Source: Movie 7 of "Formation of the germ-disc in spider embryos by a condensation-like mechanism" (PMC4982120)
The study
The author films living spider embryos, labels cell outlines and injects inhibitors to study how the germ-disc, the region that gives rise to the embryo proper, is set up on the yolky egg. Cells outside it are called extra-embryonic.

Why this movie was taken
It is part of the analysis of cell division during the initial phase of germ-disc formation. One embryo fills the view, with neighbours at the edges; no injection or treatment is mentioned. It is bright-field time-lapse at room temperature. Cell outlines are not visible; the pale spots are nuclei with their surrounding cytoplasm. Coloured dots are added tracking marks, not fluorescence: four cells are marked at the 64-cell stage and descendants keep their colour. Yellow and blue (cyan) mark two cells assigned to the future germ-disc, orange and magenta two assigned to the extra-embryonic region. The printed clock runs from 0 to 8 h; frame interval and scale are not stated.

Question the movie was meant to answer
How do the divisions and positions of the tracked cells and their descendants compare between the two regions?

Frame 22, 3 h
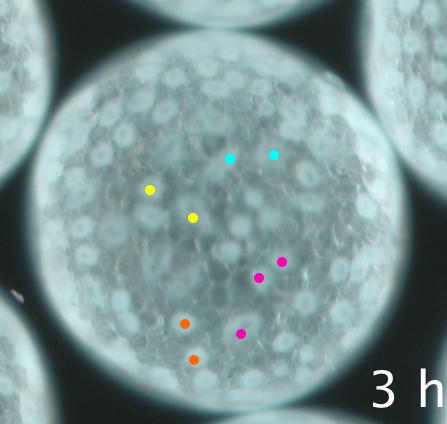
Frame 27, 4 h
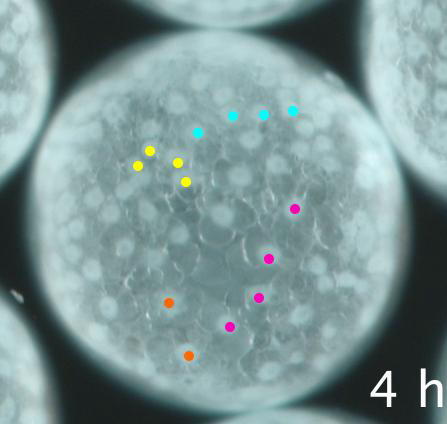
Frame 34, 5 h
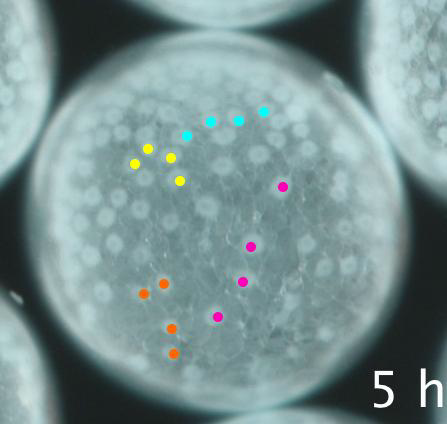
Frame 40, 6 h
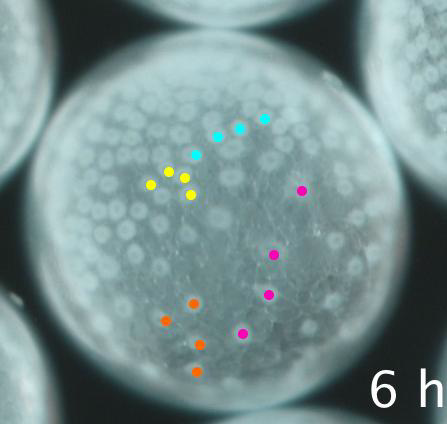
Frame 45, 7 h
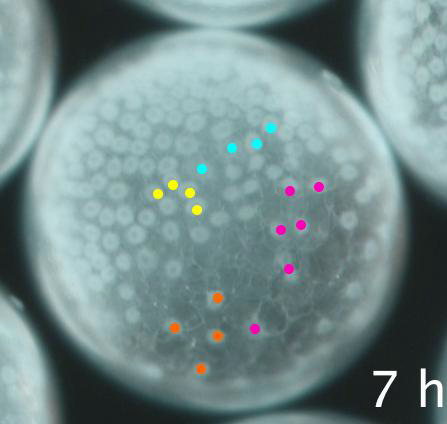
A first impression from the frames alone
A mechanical turning point at about 5 h: drift reverses, yolk outlines fade and the envelope gap opens together. Cyan and yellow reach their farthest point from orange around frame 30. The surface then turns back while the curved outlines that filled the centre since about frame 21 fade, and a dark gap becomes visible under the envelope by about frame 34. The cyan row also shortens. The notes record these separately. Their near coincidence within about 40 minutes suggests one change of state, such as a tightening cortex, closer packing of cells with smoother surfaces, or fluid or yolk moved to the outside. Companion work from this study reports that forming disc cells expel yolk. Whether that drives this event is inference.

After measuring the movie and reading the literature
Spider egg shrinks from its shell, then turns
The 5-hour "turning point" is mainly the already described shrinkage of the spider egg away from its shell; in the one tracked embryo the changes follow one another over about two hours, and in three other embryos any lasting turn comes clearly later than the shrinkage.

First, what counts against a single turning point. The reader proposed that drift reversal, outline fading and gap opening start together and reflect one change. In this embryo they start at different times, and in 0 of 3 other untreated or control embryos does a lasting reversal come with contraction. The decisive tests, membrane imaging and actomyosin inhibition through 4-6 h, cannot be run on these files.

What is seen. The egg surface is still until frame 17, moves upward from 18-19, and turns at 31 after about 21 degrees. Before frame 26 much of the flow is not rigid rotation. The curved outlines peak at 28, lose a third of their excess or more by 29, are half gone at 32 and near baseline by 38. The gap is half open at 27-28 on the sides and by 32-33 at the top; an edge-corrected measure gives 27-28 in 5 of 5 sectors, without the top, with one unstable onset. Background and debris are stable, although the author adjusted brightness.

Other embryos separate these parts. Gap opening was measured in 4 of 4 further embryos. In Movie 8 it is half open at 25-28 in 4 of 6 sectors and outlines peak at 27 but fade only partly; drift stops at 32-33 and returns for good only from about 49. In Movie 1 the gap is open by 21 and the reversal follows after 36. In the Movie 10 control the rim changes at 41-49 and the reversal follows at 67-80.

The gap is therefore the late stage 2 contraction, stated in the paper and shown in Fig. 1c. A tarantula contracts in a similar way. That contraction also drives the drift and outlines is inferred from timing in 2 embryos; the weaker outline rise after the earlier division round suggests a cell-cycle share.

The reversal is probably a separate step. Yellow and cyan cells crowd while magenta cells spread from about then, and in Movies 1 and 2 the disc or its thickening ends at the top or view centre. Righting by weight or buoyancy fits, but gravity was never varied and the drift flips again at 43-50. One alpha-amanitin embryo changes at the rim yet hardly moves later; it also forms no disc, so this is only a lead.

What is left as new is small: a rotation and outline time course that I did not find in the passages and figures read. The main event is known.

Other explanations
(a) One simultaneous change at about 5 h: 10%. For: outline half-fall (32), reversal (31) and top gap (33) lie within about 20 min. Against: motion precedes by about 2 h, side gap by 30-40 min; 0 of 3 other embryos couple the reversal to contraction.
(b) Lighting, focus or dot placement: under 5%. Undotted flow agrees; background stable. Brightness was adjusted by the author, so intensity alone is weak evidence.
(c) Outlines are cell-cycle effects: 35% as contributor. For: an earlier rise at 8-18 follows the previous division round. Not tested per cell.
(d) Yolk or fluid expelled into the gap: under 10% for yolk; fluid source untested. Fig. S3b shows a yolk granule moved basally or excluded from a cell, not outward.
(e) Passive rolling or dish tilt: 10%. Neighbour patches start moving at different times and directions (left from about 19, upper right from about 26), but are small and noisy.
(f) Division waves drive rotation: 15%. Upward phases overlap dividing periods here; no test in other movies.

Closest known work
PMC4982120 (source, opened): nearest; same contraction, gap and sequence to disc formation. Left unreported in what I read: rotation, its reversal, and outline time course.
PMC7128004 (tarantula, opened): contraction makes a fluid-filled space in the upper third of the egg; denser yolk settles by gravity. Different species; no reversal in the passages read.
PMC3141654 (Cupiennius, passages): egg appears to contract with division cycles; older term Eikontraktion. No reversal in the passages.
PMC9535882 (Parasteatoda, passages): density shift to a disc by tracking; stage-4 embryos skewered to prevent rotating, so embryo rotation is known, at a later stage.
PMC7082966, PMC9574639 (opened, term search only): no match.

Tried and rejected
Single simultaneous onset. Lighting or focus as cause. Foreshortening as sole cause of the cyan row's shortening (two assumed radii). Movie 8 caveats: the egg edge shifts at frames 20-25 and its outline is not a circle, so gap timing was redone relative to the edge; one sector (290-315) brightened and shows no gap. Movie 10 control's inner ring did not rise steadily (132 at 41-48, down to 116, later 145), so its contraction time rests on the outer ring and on sight. Movie 2's lit area gave no clean contraction time: it falls until frame 49 as dark extra-embryonic surface appears, then rises. Top sector in a check used a threshold spoiled by the neighbouring egg. Movie 1 frames come in identical pairs, and its flow mixes contraction with rotation. Checks gave no output and a check an error; redone in 22 and 35.

